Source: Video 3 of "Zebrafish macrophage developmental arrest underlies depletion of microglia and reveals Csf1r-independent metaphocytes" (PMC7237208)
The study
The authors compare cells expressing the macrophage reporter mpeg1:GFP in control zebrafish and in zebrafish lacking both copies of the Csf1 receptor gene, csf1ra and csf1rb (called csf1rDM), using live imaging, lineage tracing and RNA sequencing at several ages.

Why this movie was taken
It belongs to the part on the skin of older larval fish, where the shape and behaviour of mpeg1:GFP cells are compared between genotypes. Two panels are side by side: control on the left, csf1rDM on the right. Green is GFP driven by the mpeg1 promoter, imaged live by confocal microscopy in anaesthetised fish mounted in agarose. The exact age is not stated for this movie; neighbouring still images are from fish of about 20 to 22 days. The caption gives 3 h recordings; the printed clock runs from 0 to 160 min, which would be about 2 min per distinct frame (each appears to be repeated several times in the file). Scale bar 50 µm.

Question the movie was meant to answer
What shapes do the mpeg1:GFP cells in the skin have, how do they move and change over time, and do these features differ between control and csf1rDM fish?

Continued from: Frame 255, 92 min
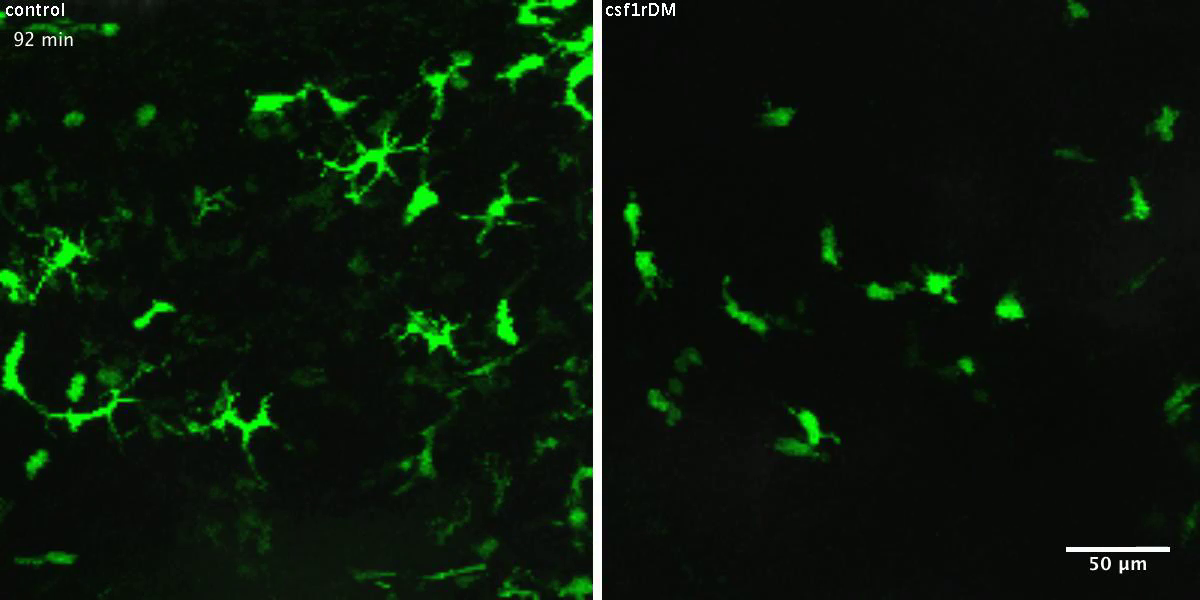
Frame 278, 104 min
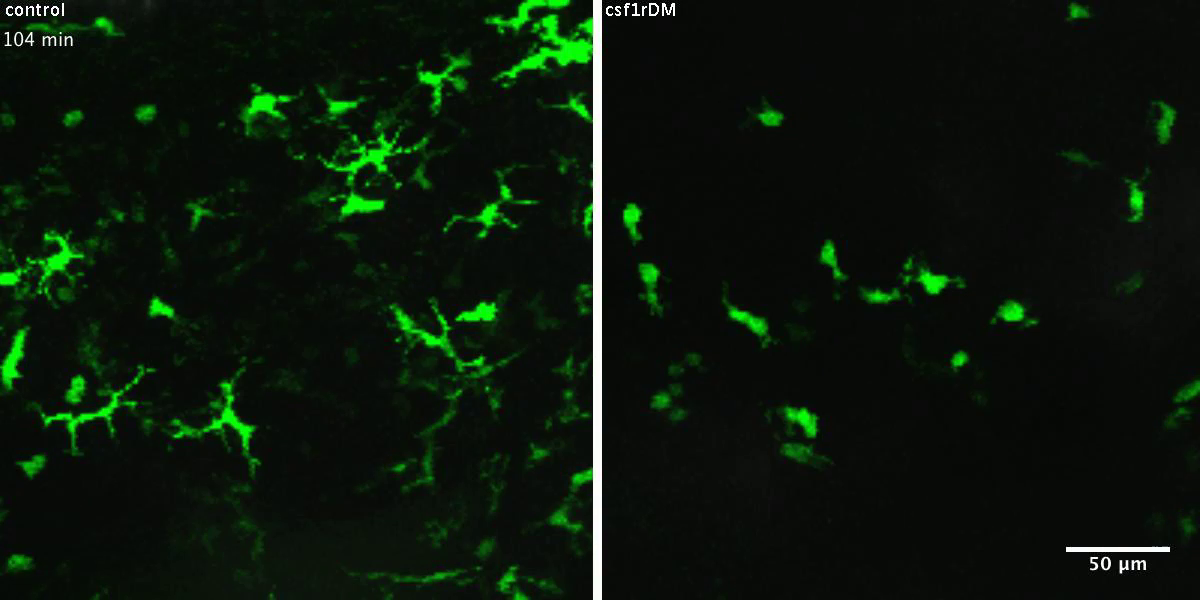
The fast unbranched cell in control skin turns and slides beneath the large star, covering about 30 µm in 12 min, so it can change course while crawling. Near it, the star's arms form a ring by 100 min that touches the mobile cell, with a bright speck inside. The ring reopens by 104 min and the cell moves on intact, which fits brief contact or overlap rather than engulfment. The dim, thin cell it crossed remains in place behind it, also intact.

The second outlined Langerhans cell seems to open from its spiky cluster into a long, forked body. One limb of that fork is dimmer and occupies the place of its dim neighbour, so it is probably two cells lying side by side. Its brighter compact neighbour rounds up, then shifts about 10–15 µm toward it. The lower-left star, in its new position, regrows a short downward arm, and the upper bridge parts again.

In csf1rDM skin, the spiky cell stretches to touch a neighbouring rod, then largely separates, and the lower pair also parts. Bodies stay nearly in place: contacts form without Csf1r, but long arbors do not.

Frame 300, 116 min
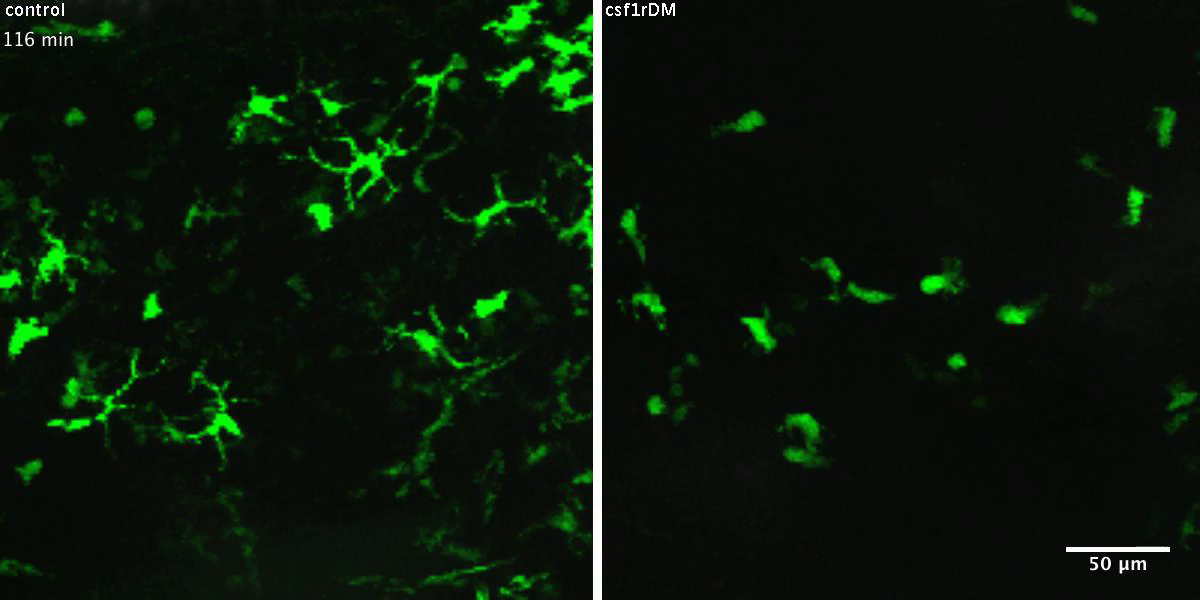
In control skin, the fast unbranched cell crawls out from under the large Langerhans cell, again with no sign of capture. By 108 min it has stretched ahead into a blunt lobe, and by 112 min its bulk has followed. A thin strand still joins it to the star, either a Langerhans arm or the mobile cell's own tail. By 116 min the strand is gone and the cell is compact and intact, about 20 µm from its starting place, which strengthens the reading of contact or overlap. The star barely moves but spreads long arms, while a cell above sends a process of roughly 25 µm toward it. The fork of the second outlined Langerhans cell thickens and then extends again, with its dim neighbour probably still overlapping it, while the brighter compact neighbour turns and crawls about 9 µm away.

In csf1rDM skin, the uppermost cell elongates with a short tail and shifts about 10 µm, and a dim cell near the far edge moves about 15 µm, so crawling persists. The spiky cell touches the rod again, then parts and rounds up. The lower pair meets around an unlabelled space, its crescent made by two apposed cells rather than one cell's arbor.

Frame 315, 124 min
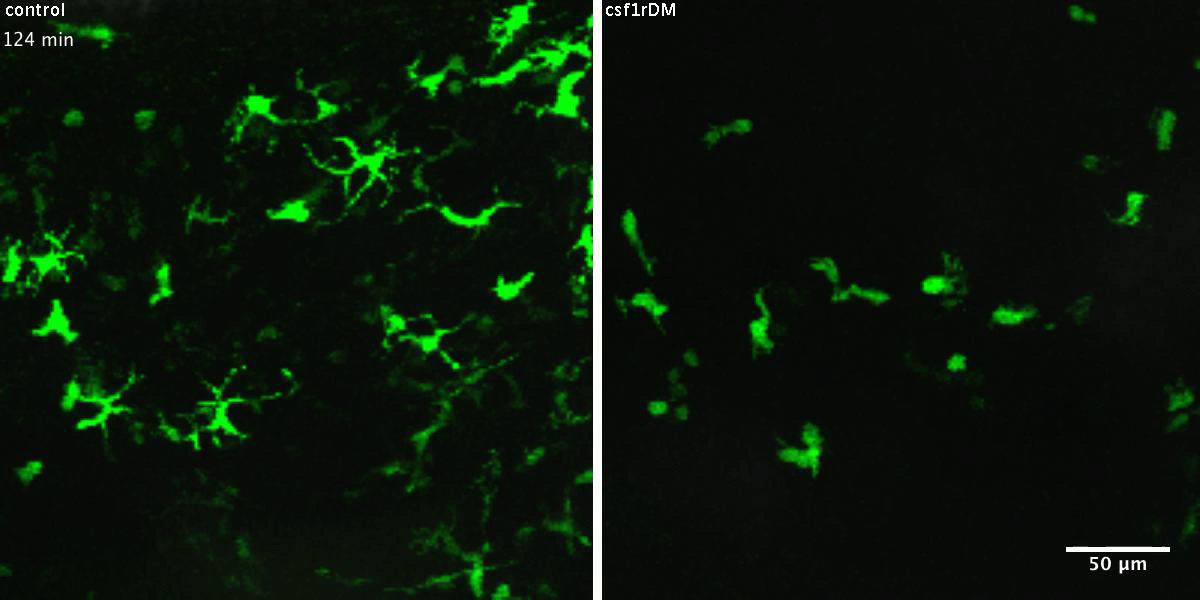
Compact control cells crawl in a simple cycle, pushing out a lobe and then pulling the body into it, while Langerhans cells mainly exchange arms. The compact cell at the far left shows this cycle clearly: by 120 min it has a broad lobe ahead, and by 124 min nearly all its bulk has moved about 15 µm into that lobe. This probably reflects actin-driven protrusion, then actomyosin contraction at the rear. The unbranched cell beyond the large star advances a similar distance with a tapered front. The metaphocyte outlined at the start also sets off again, covering about 12 µm. Among the Langerhans cells, the process sent toward the large star is gone by 120 min. In the lower pair, one cell shortens its long arm while its partner casts a hooked one of roughly 30 µm. A branched cell near the lower edge brightens, possibly by entering the focal plane.

In csf1rDM skin, the lower pair closes its space into one lobed mass, with no cargo evident. Another cell stretches into a hooked rod of about 30 µm. The uppermost cell and the dim cell near the far edge each crawl about 10 µm, so both plasticity and slow migration persist without an arbor.

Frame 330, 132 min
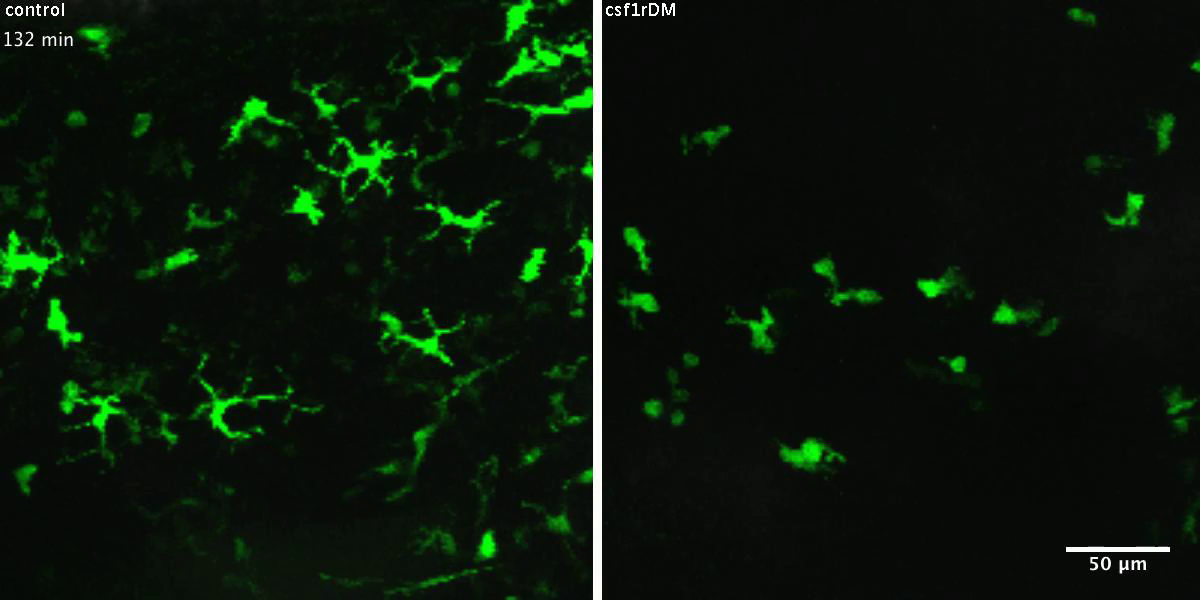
In control skin, Langerhans cells switch between stretched and many-armed shapes in both directions, while compact cells keep crawling. The smooth arched cell sprouts lower twigs by 128 min and becomes spikier, its body barely moving. Near the upper right, a thick column flattens into a long body with processes reaching roughly 40 µm. The first outlined Langerhans cell straightens its hooked arm by 128 min and then extends others upward, probably redistributing actin and membrane. The upper bridge parts again. Two compact cells, one of them the metaphocyte outlined at the left, each shift roughly 15 µm, but the one beneath the large star stalls, becomes spiky and slips back about 8 µm. Crawling is thus intermittent and reversible. Near the lower edge, a branched cell appears to condense into a bright teardrop, although overlap or a focal shift could mimic this.

In csf1rDM skin, a rod opens into a short-armed star, while the lower mass elongates without splitting. A dim cell crawls about 15–20 µm up to a brighter neighbour, and the uppermost cell moves about 7 µm, so travel at these rates is not exclusive to controls. Arms remain short.

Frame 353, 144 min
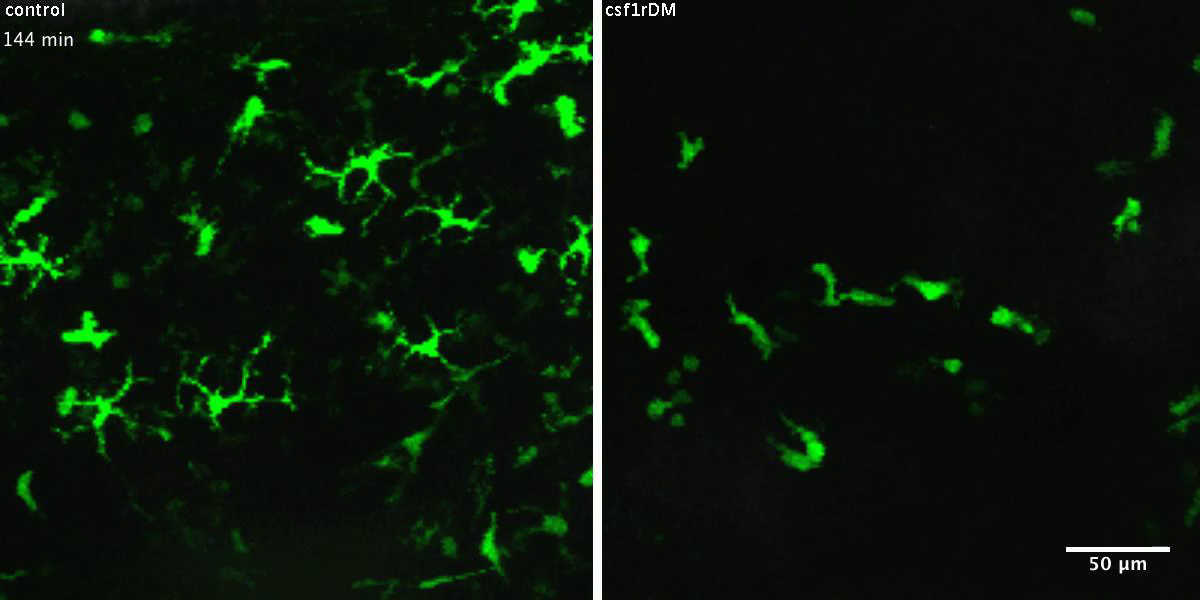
Branched and crawling behaviour are not fixed classes in control skin. One partner of the recurrent upper bridge loses most of its twigs by 136–140 min, becomes a smooth hook, and lies roughly 35 µm away by 144 min, putting out twigs again. If this is one cell, as its intermediate shapes suggest, some branched cells can travel as fast as compact ones, so the earlier split by speed was too strict. Near the upper right, a flattened cell condenses into a block, probably by actomyosin contraction.

The metaphocyte outlined at the left, now a compact rod, meets a dim branched cell by 140 min and overlaps it, with no uptake shown. At the far left, an elongated body emerges from beside a Langerhans cell, more likely overlapping cells parting than division. The compact cell below shifts about 12 µm and spreads blunt lobes.

In csf1rDM skin, the short-armed star draws into a rod of about 35 µm and the lower mass reopens into a crescent with no cargo evident. The uppermost cell crawls about 14 µm and turns. Shape changes and migration continue without a long arbor.

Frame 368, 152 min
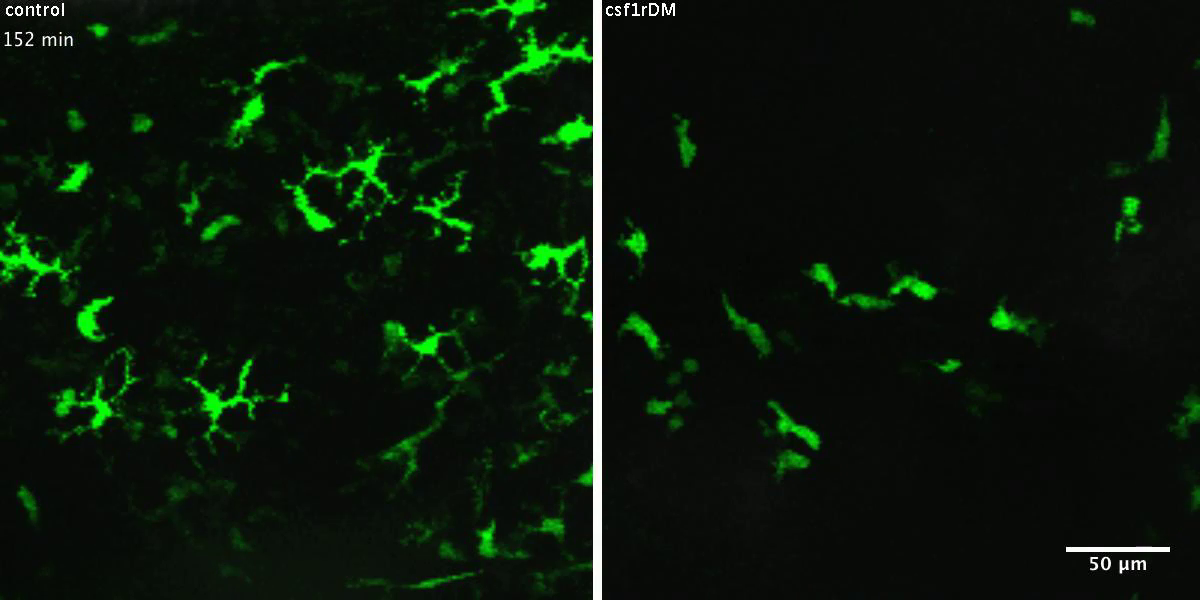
Contacts between mpeg1:GFP cells in control skin mostly end with both partners visible, which argues for brief meetings or overlap rather than engulfment. The outlined metaphocyte separates from the dim branched cell by 148 min, then becomes an arched body as the two move apart. At the far left, the elongated cell leaves the Langerhans cell at a steady pace, about 25 µm in 8 min, which supports the earlier reading of overlapping cells parting. Beneath the large star, the compact cell stretches up to meet one of its arms, so this new ring is built by two cells. Near the right edge, another compact cell meets a branched cell's arm by 148 min and merges with its outline by 152 min, a contact still unresolved. The compact cell farther left turns from lobed to crescent-shaped with little travel.

In the lower pair, one Langerhans cell loses its downward arm and bends fine upper processes into a loop, while its partner shortens an upper arm by roughly 10 µm.

In csf1rDM skin, the lower crescent resolves into two rods and then separates, confirming two cells. Others stretch or sprout, but bodies hardly travel over these 8 min and no long arbor forms.

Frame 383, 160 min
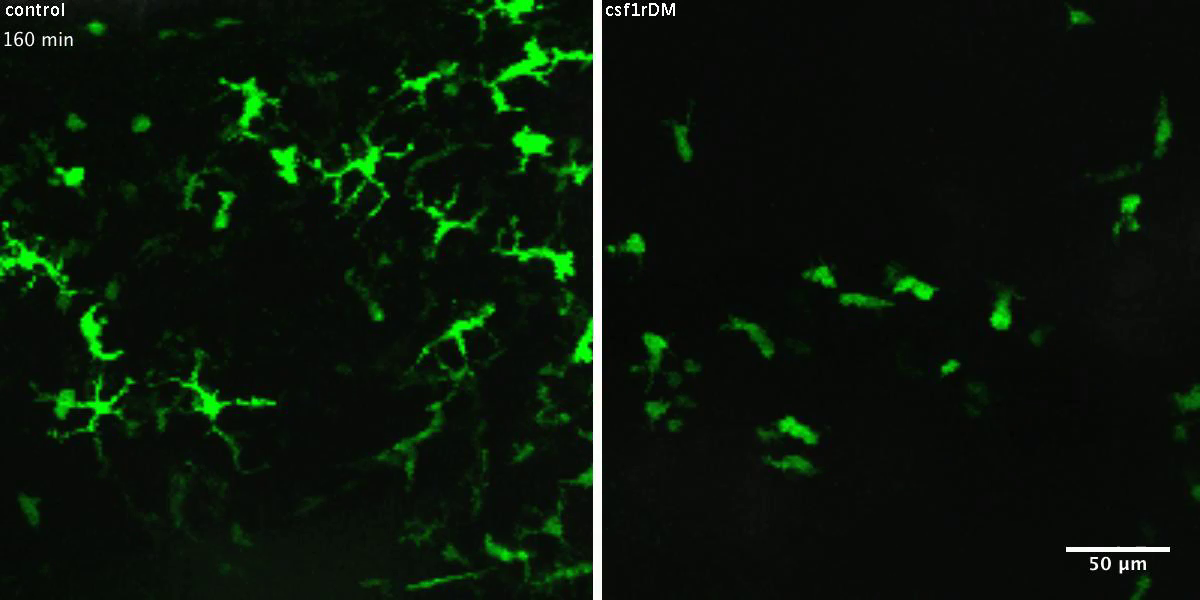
Control Langerhans cells end the recording still swapping arms, and most compact cells leave their contacts intact. Beneath the large star, the compact cell draws up along the contacting arm by 156 min, then rounds into a block about 25 µm from its start, almost free of the star. The two-cell ring opens without engulfment. The second outlined Langerhans cell and its dim companion also part, and the Langerhans cell stretches away with its body shifted by roughly 15–20 µm. Near the right edge, the joined compact and branched cells surround a space of 15–20 µm at 156 min, which opens into a long arm by 160 min. The compact cell can no longer be told apart, so overlap and uptake both remain possible there. In the lower pair, one loop unfolds into a star and its partner grows a descending arm of about 30 µm.

In csf1rDM skin, the lower pair stays apart as two rods, one cell at the left crawls about 9 µm, and others bend or thicken nearly in place. Over 160 min, no long, many-armed arbor formed there, which supports loss of Langerhans cells with surviving metaphocytes, although shape cannot prove lineage.

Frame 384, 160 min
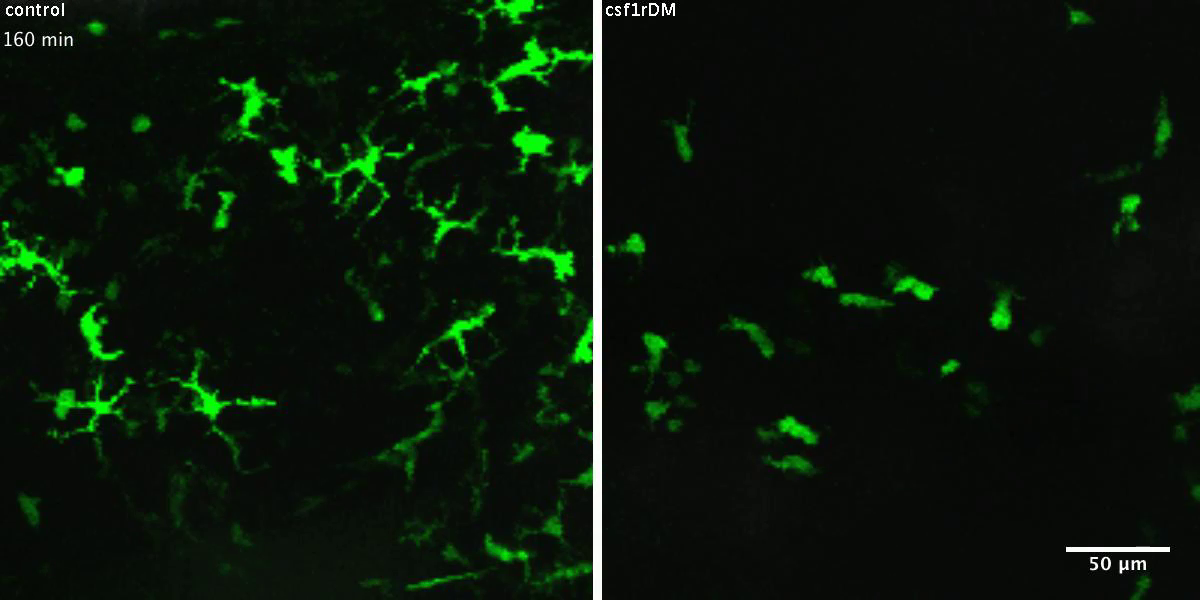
The mpeg1:GFP cells show no change in either genotype, because the clock still reads 160 min and this is a repeat of the same time point. The stillness therefore does not mean that Langerhans cells have stopped probing or that compact cells have stopped crawling, since both were active up to the last interval.

The closing state matches the earlier reading: control skin keeps many-armed Langerhans cells alongside compact cells, whereas csf1rDM skin holds only scattered rods and short-pronged cells. What the movie shows is a lasting difference in arbor size and cell mix. That Csf1r loss removes Langerhans cells and spares metaphocytes remains an inference, which needs the lineage tracing and RNA sequencing to test it.

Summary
Control skin holds two overlapping behaviours among mpeg1:GFP cells. Branched cells, two of them outlined by the authors as Langerhans cells, extend and withdraw arms of 20–40 µm within 4 min steps, probably through local actin turnover, so they sample much epidermis. Most bodies end within about 20 µm of where they began, but one star relocated roughly 30 µm by filling an arm and retracting its old end (68–92 min). They loop around small spaces, usually without labelled content; one ring (56–64 min) filled with GFP that was probably a dim neighbour's lobe, and a dim cell parted from it at the end. Compact cells crawl in bouts by advancing a lobe and then the body. A labelled metaphocyte stayed put for 68 min, then ended 75 µm away, and an unbranched cell covered about 95 µm in 48 min (56–104 min). One late contact at the right edge remained unresolved.

In csf1rDM skin, sparser rounded cells, rods and short-pronged cells keep protruding, touching and separating, but build no long arbor. After allowing for drift, the uppermost cell moved 86 µm in 160 min, and a dim cell about 45 µm in 36 min; the leftmost probably moved about 70 µm. Loss of Csf1r therefore leaves motile cells, but not the highly branched population.

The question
The movie answers clearly on shape and partly on movement. Control cells include long-armed, repeatedly remodelled Langerhans cells alongside compact ones (0, 40, 92, 132 and 160 min). csf1rDM cells are fewer and mostly compact or rod-like; they fork briefly (28, 64, 132 min), but their arms stay short. Both genotypes change shape within 4 min.

Fast travel is more obvious in controls: the two labelled csf1rDM metaphocytes ended within about 10 µm of their starts. Yet at least two csf1rDM cells crawled far, so migration persists. Few trackable cells and frequent overlap prevent a firm speed comparison. With one field per genotype, and shape as the main guide, the movie supports but does not prove selective loss of Langerhans cells with surviving metaphocytes. Independent work also found adult csf1ra/csf1rb mutant epidermis lacking Langerhans cells, and describes metaphocytes as having fewer, simpler protrusions (PMC10110399).

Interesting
1. A control Langerhans cell cups part of a dim mpeg1:GFP neighbour (56–64 min), and a dim cell stays beside it until they part at the end. Metaphocytes are reported to pass antigen to Langerhans cells by dying and being eaten (cited in PMC10110399), but here a dim cell survives. The contact is clear, its identity and purpose a guess; separate labels for the two cell types and a cargo dye, imaged in three dimensions, would tell overlap from transfer.

2. Control Langerhans-like cells can relocate in two ways: one branched star moves its bulk along an arm (68–92 min), while a bridge cell smooths, shifts about 35 µm and grows twigs again (132–144 min). Confidence is moderate, because both pass through visible intermediates; photoconverting single cells and imaging faster would test it.

3. Compact cells pause for long periods and then crawl, and most travelled less in csf1rDM skin, despite clear exceptions. Control compact cells may include other leucocytes, or metaphocyte movement may depend on Langerhans cells. Confidence is low; tracking with a metaphocyte lineage label in several fish would distinguish these, as would removing Langerhans cells while leaving Csf1r intact.

